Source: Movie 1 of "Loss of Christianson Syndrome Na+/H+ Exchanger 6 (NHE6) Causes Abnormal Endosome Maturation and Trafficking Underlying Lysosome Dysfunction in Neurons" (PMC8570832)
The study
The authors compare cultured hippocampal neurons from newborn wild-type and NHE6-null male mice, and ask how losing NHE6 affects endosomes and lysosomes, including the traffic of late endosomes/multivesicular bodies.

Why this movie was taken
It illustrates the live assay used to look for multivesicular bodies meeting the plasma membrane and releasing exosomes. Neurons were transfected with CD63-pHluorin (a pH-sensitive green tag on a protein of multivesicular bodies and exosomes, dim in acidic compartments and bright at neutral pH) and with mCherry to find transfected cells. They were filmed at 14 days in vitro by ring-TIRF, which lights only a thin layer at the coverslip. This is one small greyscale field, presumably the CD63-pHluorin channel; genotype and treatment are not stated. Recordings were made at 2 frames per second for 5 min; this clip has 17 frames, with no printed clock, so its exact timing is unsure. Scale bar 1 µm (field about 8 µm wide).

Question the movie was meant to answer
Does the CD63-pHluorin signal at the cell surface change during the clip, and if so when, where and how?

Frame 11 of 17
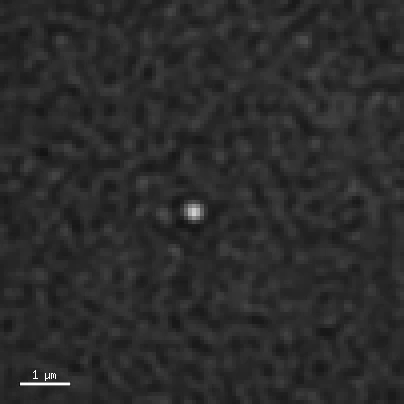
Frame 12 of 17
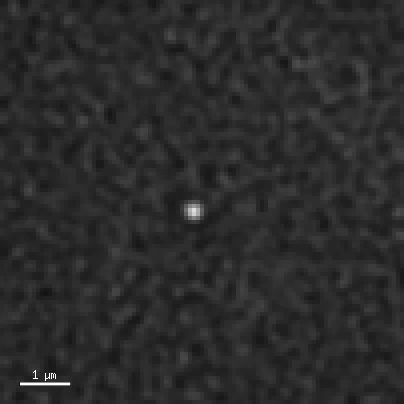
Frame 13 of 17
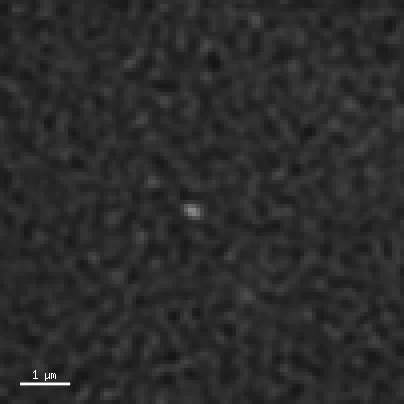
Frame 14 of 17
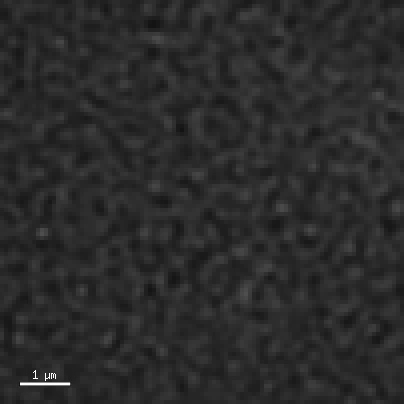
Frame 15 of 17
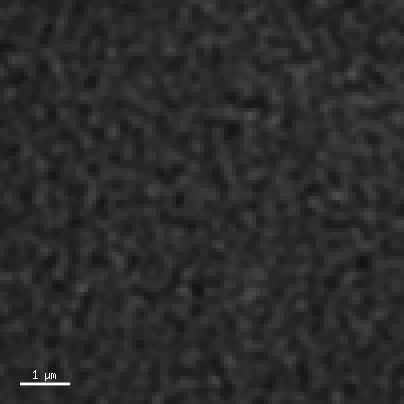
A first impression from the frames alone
CD63 vanishes in two steps after a flat plateau: bright, about half, then background, with no halo or departing bright spot. Seen: the spot is near its brightest in frame 12, about half as bright in frame 13 and at background from frame 14 to the end. Known: CD63-pHluorin fusions in HeLa cells last far longer on average (over 100 s, PMC5839777), so a visit of about five seconds is short if the clip keeps 2 frames per second. Inference: a multivesicular body with many tagged vesicles should lose signal gradually by diffusion, bleaching or re-acidification. A square time course suggests an all-or-none step. Candidates are a held exosome package detaching as a unit, late resealing with fast re-acidification, organelle withdrawal, or a source of only one or a few fluorophores (for example a single exosome or tag that bleaches or unbinds, with the half-bright frame being a loss partway through an exposure). The few-fluorophore reading would change what the assay counts as a fusion.

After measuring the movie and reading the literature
CD63 spot holds steady, then vanishes within a second
In the one event filmed, a glowing CD63 spot stayed about equally bright for nine frames, was roughly half as bright for one and was then gone, but the clip cannot tell whether its source left, was pulled back, turned acidic, bleached or spread out too thinly to see.

The tests that would name a cause could not be run: there are no raw counts, exposure time, second tag, pH pulses, laser-power series or other movie. What follows rests on 1 event in 1 movie.

CD63 marks late endosomes and the exosomes they release; with pHluorin it lights up when its surroundings turn neutral, usually because the organelle has opened. The question is how one such light goes out.

The core of the first reader's description is seen. The spot reaches full brightness between frames 3 and 4, stays level for nine frames (mean 148, CV 8.3%, no significant slope), reads 86 in frame 13 and background in frame 14. This is not noise, drift, saturation or a repeated frame. Steady decay from onset fits badly, so many tags leaking or bleaching throughout is not what the trace shows.

Two parts fail. 'Two steps' rests on one intermediate frame; a fast continuous fall fits as well (residuals 1,703 v. 1,769). 'No halo' is true of the pixels but weak evidence: the clip looks filtered, and when the spot's own signal was spread over 300 nm under similar filters, its peak was at or below noise. Dispersal could therefore produce this ending.

Some measurements complicate a clean, isolated ending. Frames 14-17 keep a slight excess at the site (z 2.7), though no more than before the event (difference z 0.8). A dim spot 0.8 um away, present before the event, fades at about the same time, more than anywhere else in the field; another, 1.95 um away, brightens within the range of chance. Both places were chosen after looking. A shared local cause, such as the membrane lifting, is possible and untested.

My odds are 0.45 for departure or dispersal of the compact source, 0.25 pore closure with re-acidification, 0.2 loss of a few fluorophores, 0.1 processing. No single mechanism is favoured.

The paper counts such events and plots neither brightness nor lifetime. Fig. 12A shows dimming at 4 s and absence at 7 s, a more graded ending; I could not match it to this clip. Fig. 13 is a drawing.

The nearest work, the assay's source, gives a mean of 107 s in HeLa cells, and another hippocampal study reports slow decay. Seconds-long receptor events in neurons and single-frame loss of CD63 in beta cells are known. What is left is one brief neuronal CD63-pHluorin example of a known kind, and a caution about reading mechanism from filtered 2 Hz clips. Times in seconds assume the stated 2 Hz.

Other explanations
All untested in this clip; probabilities are judgements.
1. Pore closure and re-acidification (kiss-and-run), about 0.25. For: shown in cultured neurons for pHluorin-tagged receptors in persistent events (PMC4217495); a plateau is expected while a pore is open. Against: tau of fall at most about 0.36 s is fast for re-acidification, usually seconds (established knowledge); in that paper control persistent events decay slowly (>3 s), and it is bafilomycin that gives plateau then faster decay; no pH pulse here.
2. One or a few fluorophores bleaching or unbinding, about 0.2. For: square trace; if the roughly 7% excess plateau fluctuation were shot noise it would mean only about 200 effective photons per frame (inference, wide, filter non-linear); unmodified pHluorin-CD63 bleaches fast (PMC7190671). Against: one exosome with many tags leaving gives the same trace; no brightness standard or power series.
3. Processing squaring off a graded tail, about 0.1. For: filtered appearance, graded Fig. 12A stills. Against: the drop itself is far above noise.
Rejected: gradual decay of a large population from onset (SSR 26,814 v. 1,769).

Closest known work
Nearest: PMC5839777 (opened by passages), the assay's source. HeLa CD63-pHluorin, sudden rise, mean duration 106.55 s (VAMP2 2.12 s, NPY 0.85 s). Same reporter and assay; differs in cell type and far longer life. Left as new: one short (about 5 s) neuronal example with a flat top and an end within 1 s.
PMC7080514 (opened): hippocampal neurons, CD63-pHluorin, long signals with slow decay, mostly somatic. Same cell and tag; opposite time course.
PMC4217495 (opened): neurons, pHluorin-tagged receptors; persistent events over 4 s that close and re-acidify; plateau then fast fall in bafilomycin. Same time scale; other cargo.
PMC11605659 (opened): EGFP-CD63 in beta cells; single-frame loss is the release criterion, release averages over 4 s, visits about 2 s. Same abrupt CD63 loss; other tag and cell.
PMC6080937 (opened): CD63-pHluorin bodies stay fused over 10 min, releasing diffraction-limited exosomes. PMC7190671 (opened): fast bleaching of pHluorin-CD63.

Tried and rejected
Exponential and linear decay from onset; saturation, duplicate frames, drift and field-wide dimming. Departing bright particle: no candidate brighter than dim background features; the dim spot 1.95 um away brightens but stays put and its rise is within the field's range. Halo: none measured, but wide spread would be undetectable, so that negative does not count. Residual signal at the site: slight (z 2.7), not above the pre-event level (z 0.8). Matching to Fig. 12A by eye failed. Searches returned no study devoted to abrupt CD63-pHluorin endings; they cover open titles and abstracts only.

